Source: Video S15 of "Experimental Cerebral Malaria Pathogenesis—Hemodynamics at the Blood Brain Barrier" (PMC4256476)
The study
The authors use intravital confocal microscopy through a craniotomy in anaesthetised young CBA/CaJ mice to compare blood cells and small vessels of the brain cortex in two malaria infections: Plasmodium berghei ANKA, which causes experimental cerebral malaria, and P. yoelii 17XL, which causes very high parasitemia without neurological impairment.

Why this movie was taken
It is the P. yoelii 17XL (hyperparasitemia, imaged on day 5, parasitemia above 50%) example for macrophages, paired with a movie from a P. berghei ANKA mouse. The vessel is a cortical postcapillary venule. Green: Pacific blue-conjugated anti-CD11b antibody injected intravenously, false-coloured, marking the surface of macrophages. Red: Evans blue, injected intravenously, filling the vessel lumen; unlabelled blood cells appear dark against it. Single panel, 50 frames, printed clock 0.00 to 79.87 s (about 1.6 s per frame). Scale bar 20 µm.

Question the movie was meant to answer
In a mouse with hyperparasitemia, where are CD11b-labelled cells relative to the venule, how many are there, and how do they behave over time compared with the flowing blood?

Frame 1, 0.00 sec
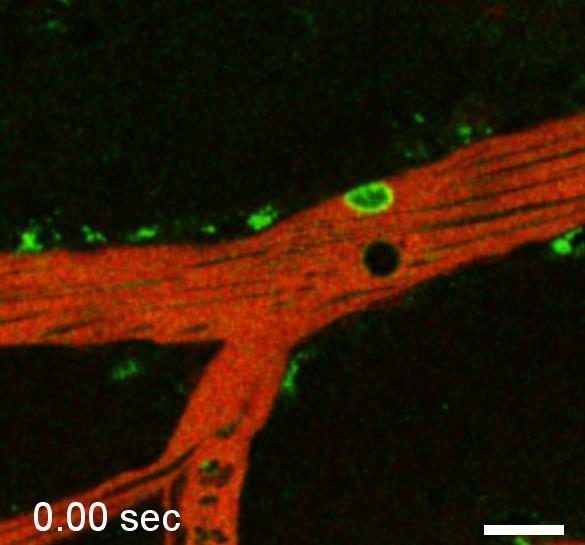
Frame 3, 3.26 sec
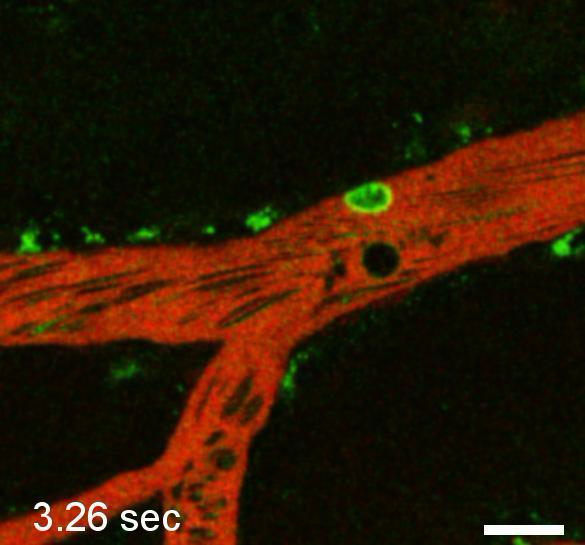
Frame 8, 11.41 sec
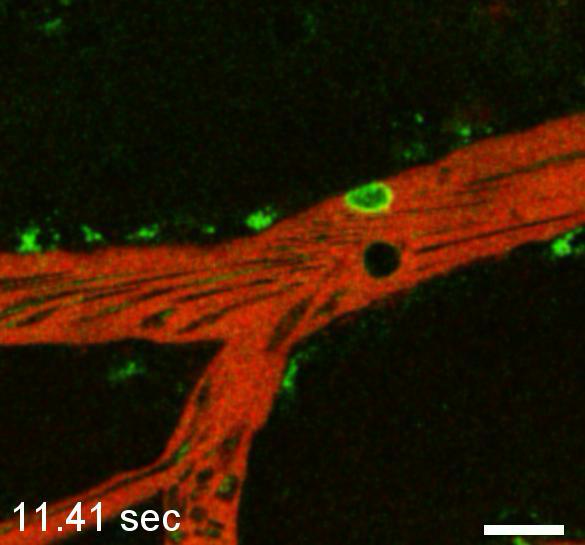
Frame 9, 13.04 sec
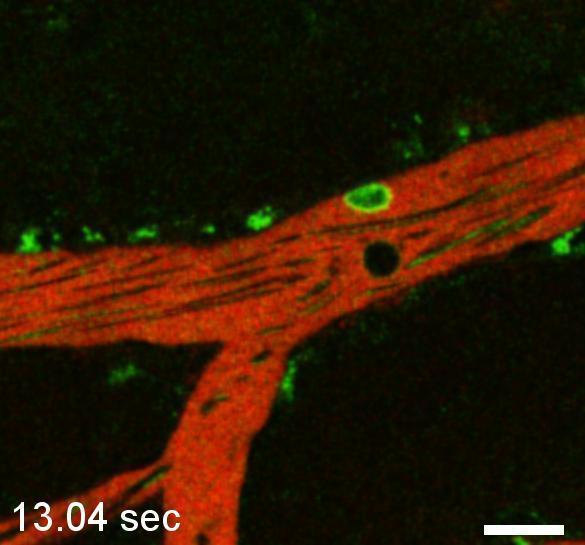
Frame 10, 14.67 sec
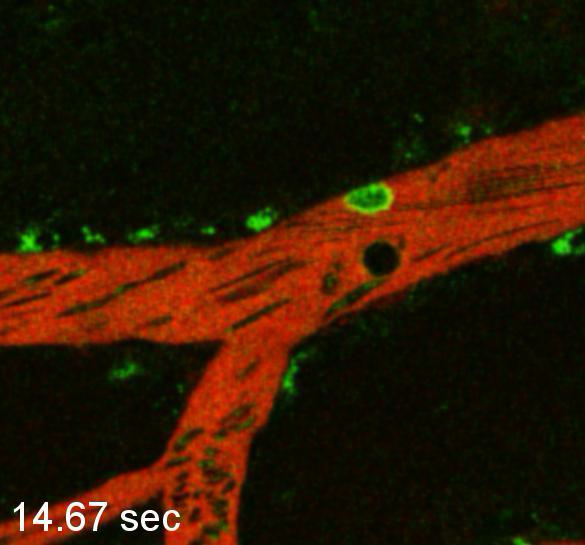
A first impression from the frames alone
The branch's 'empty', 'streaked' and 'crowded' states may be one rhythmic blood-speed oscillation, not changing red-cell supply. Seen: few-and-long cells (frames 6, 16, 33) alternate with many-and-compact cells (10, 17, 34, 49), and frames 40 and 45 are nearly cell-free in the upper branch at unchanged width. Sometimes both states share one branch with an abrupt boundary across it (frames 18, 19, 36, 38, 41). By eye, frames with fine trunk streaks (6, 13, 16, 18, 23, 30, 33, 38, 40, 45, 47, 50) fall near a spacing of 2.45 frames, about 4 s apparent. This is a post-hoc fit with some extra frames. Known: when cells move with the slow scan at nearly its speed, they look long and few; when they outrun it, they look short and numerous. Inference: one pulse (breathing or heartbeat, aliased) would explain length, number and apparent plasma gaps together. It would weaken the earlier reading of uneven supply from capillary forks. It also makes each frame a rough speed record: the whole field spans about 147 µm in up to 1.6 s, so near-co-moving cells would travel at very roughly 100 µm/s.

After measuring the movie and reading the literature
One pulse makes red cells look sparse, crowded
In this one brain venule the blood cells look few and stretched or many and compact because blood speed rises and falls about once or more each second under a slow scanning beam, while the share of the vessel filled by cells stays about the same.

The cause of the rhythm in the body is untested: without line time, ECG or a breathing trace, breathing is an inference. What the movie does show is narrower and firm.

A side branch of a cortical venule in one mouse with heavy P. yoelii infection seems to change its contents between frames: nearly empty, holding a few long streaks, or crowded with small cells. The reader proposed that blood speed, not red-cell supply, was changing. The pixels support this.

I measured streak orientation in row strips of all 50 frames and sought one frequency across frames and rows. In 3 of 3 regions the same peak appears, 0.41 cycles per frame (equivalently 0.59) and 0.003 cycles per row, above every shuffled control. Figure 2 shows this field turned 90 degrees, so I tested the other axis: phase runs along rows and not columns, as a vertical slow scan requires. Folding 388 branch objects on this phase is the decisive test. Number changes four-fold and median height from 8.8 to 2.4 µm in opposition, while the occupied fraction stays at 0.15-0.19 (p=0.55). A scan line travelling with the cells meets fewer and stays longer on each. Varying supply should have changed the occupied fraction. Phase explains half the frame-to-frame variance in number, without excess scatter left over.

Some measurements fit less well. Height and streak slope barely correlate across single objects. Frame 40 is emptier than predicted, though only about five-fold rarer than 50 frames would give. With row-common signal removed, the right trunk test fails. Small tissue movements share the rhythm, under 0.2 µm, too little to stretch cells.

The 4 s period is an alias. About 1.65 cycles pass within one frame's displayed rows, so the true rate is at least about 1 Hz, probably 1-1.6 Hz. That favours breathing over the 4-5 Hz heartbeat expected under ketamine-xylazine (inferred). The reader's 100 µm/s describes only the branch in slow phase.

One of five other movies, S13, has a similar row-banded rhythm in 3 of 3 regions, nearly frame-locked. S4 and S5 gave nothing consistent, but the method is unproven in dense blood, so nothing follows about infection.

The source paper states that slow scanning distorts cells; I found no rhythm reported. The size equation is published (PMC6610068) and venular pulsatility under anaesthesia is known. This is a well-supported, ordinary explanation and a caution: single frames of this movie should not be read as empty or crowded vessels.

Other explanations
1. Real change in red-cell supply. For: frame 40 (P 0.005 alone; 0.2 expected in 50). Against: occupied fraction does not follow phase (p=0.55), residual counts are not over-dispersed (0.70), the trunk shares the rhythm. Main cause 3%; a small extra contribution is not excluded.
2. Heartbeat instead of breathing. For: venular pulsatility in anaesthetised mice follows the cardiac cycle (PMC9191662). Against: ketamine-xylazine halves a normal 8-10.6 Hz rate to about 4-5 Hz, which would need the displayed rows scanned in about 0.4 s of 1.63 s. 30%; a very slow heart in a sick mouse, or an unusual scan setting, is untested.
3. Tissue or focus motion. For: the rimmed cell moves with the rhythm by 0.72 px (p<0.001), two spot groups by 0.67-0.73 px (p=0.03, 0.015), and one of six walls by 0.38 px (p=0.036; two others p=0.052). Against: all under 0.2 µm, too small to stretch cells several-fold; branch walls show none. 2%.
4. Scanner or mains fault. For: S13's rhythm is nearly frame-locked. Against: different frame frequency in the main movie at the same clock. 1-2%.
5. Chance or eye-fitting: rejected by shuffles in 3 of 3 regions.

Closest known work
Nearest opened: PMC6610068 (passages read), which derives apparent red-cell size as D x Vscan/(Vscan - Vcell), longer with anterograde and shorter with retrograde scanning. Same kinematics; there line scans along a vessel, here the slow axis of a full-frame raster. PMC9191662 (passages read): pulsatile flow tied to the cardiac cycle in cortical arterioles and venules, by ultrafast imaging in uninfected mice. PMC12822393 (passages read): ketamine-xylazine raises venous flow pulsatility about 75-120% and halves heart rate. Santisakultarm 2012 (PMC3330793): title reports cardiac- and respiration-dependent pulsatile flow in mouse cortical vessels, probably the same biology; I tried to open it and it is not in the collection. Left as new: only the recovery of such a rhythm from rows of a slow confocal movie, in one P. yoelii venule, and the demonstration that it makes the branch look empty or crowded. Searches were limited.

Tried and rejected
Raw-line scale from interpolation signatures: only compression-block peaks clearly seen, line time not recovered. Absolute scan or flow direction: only their agreement in the branch is supported. Single-object height against slope: weak. Column-axis scan: rejected. S5's low-frequency peak: rejected, regions disagree. S22's peak: rejected, z-stack. Removing row-common signal in the main movie: the right trunk falls below shuffles (28.0 against a limit of 32.1) and the left trunk's row frequency shifts to -0.008, with only 8-11 rows to fit; the branch survives (191 against 47).

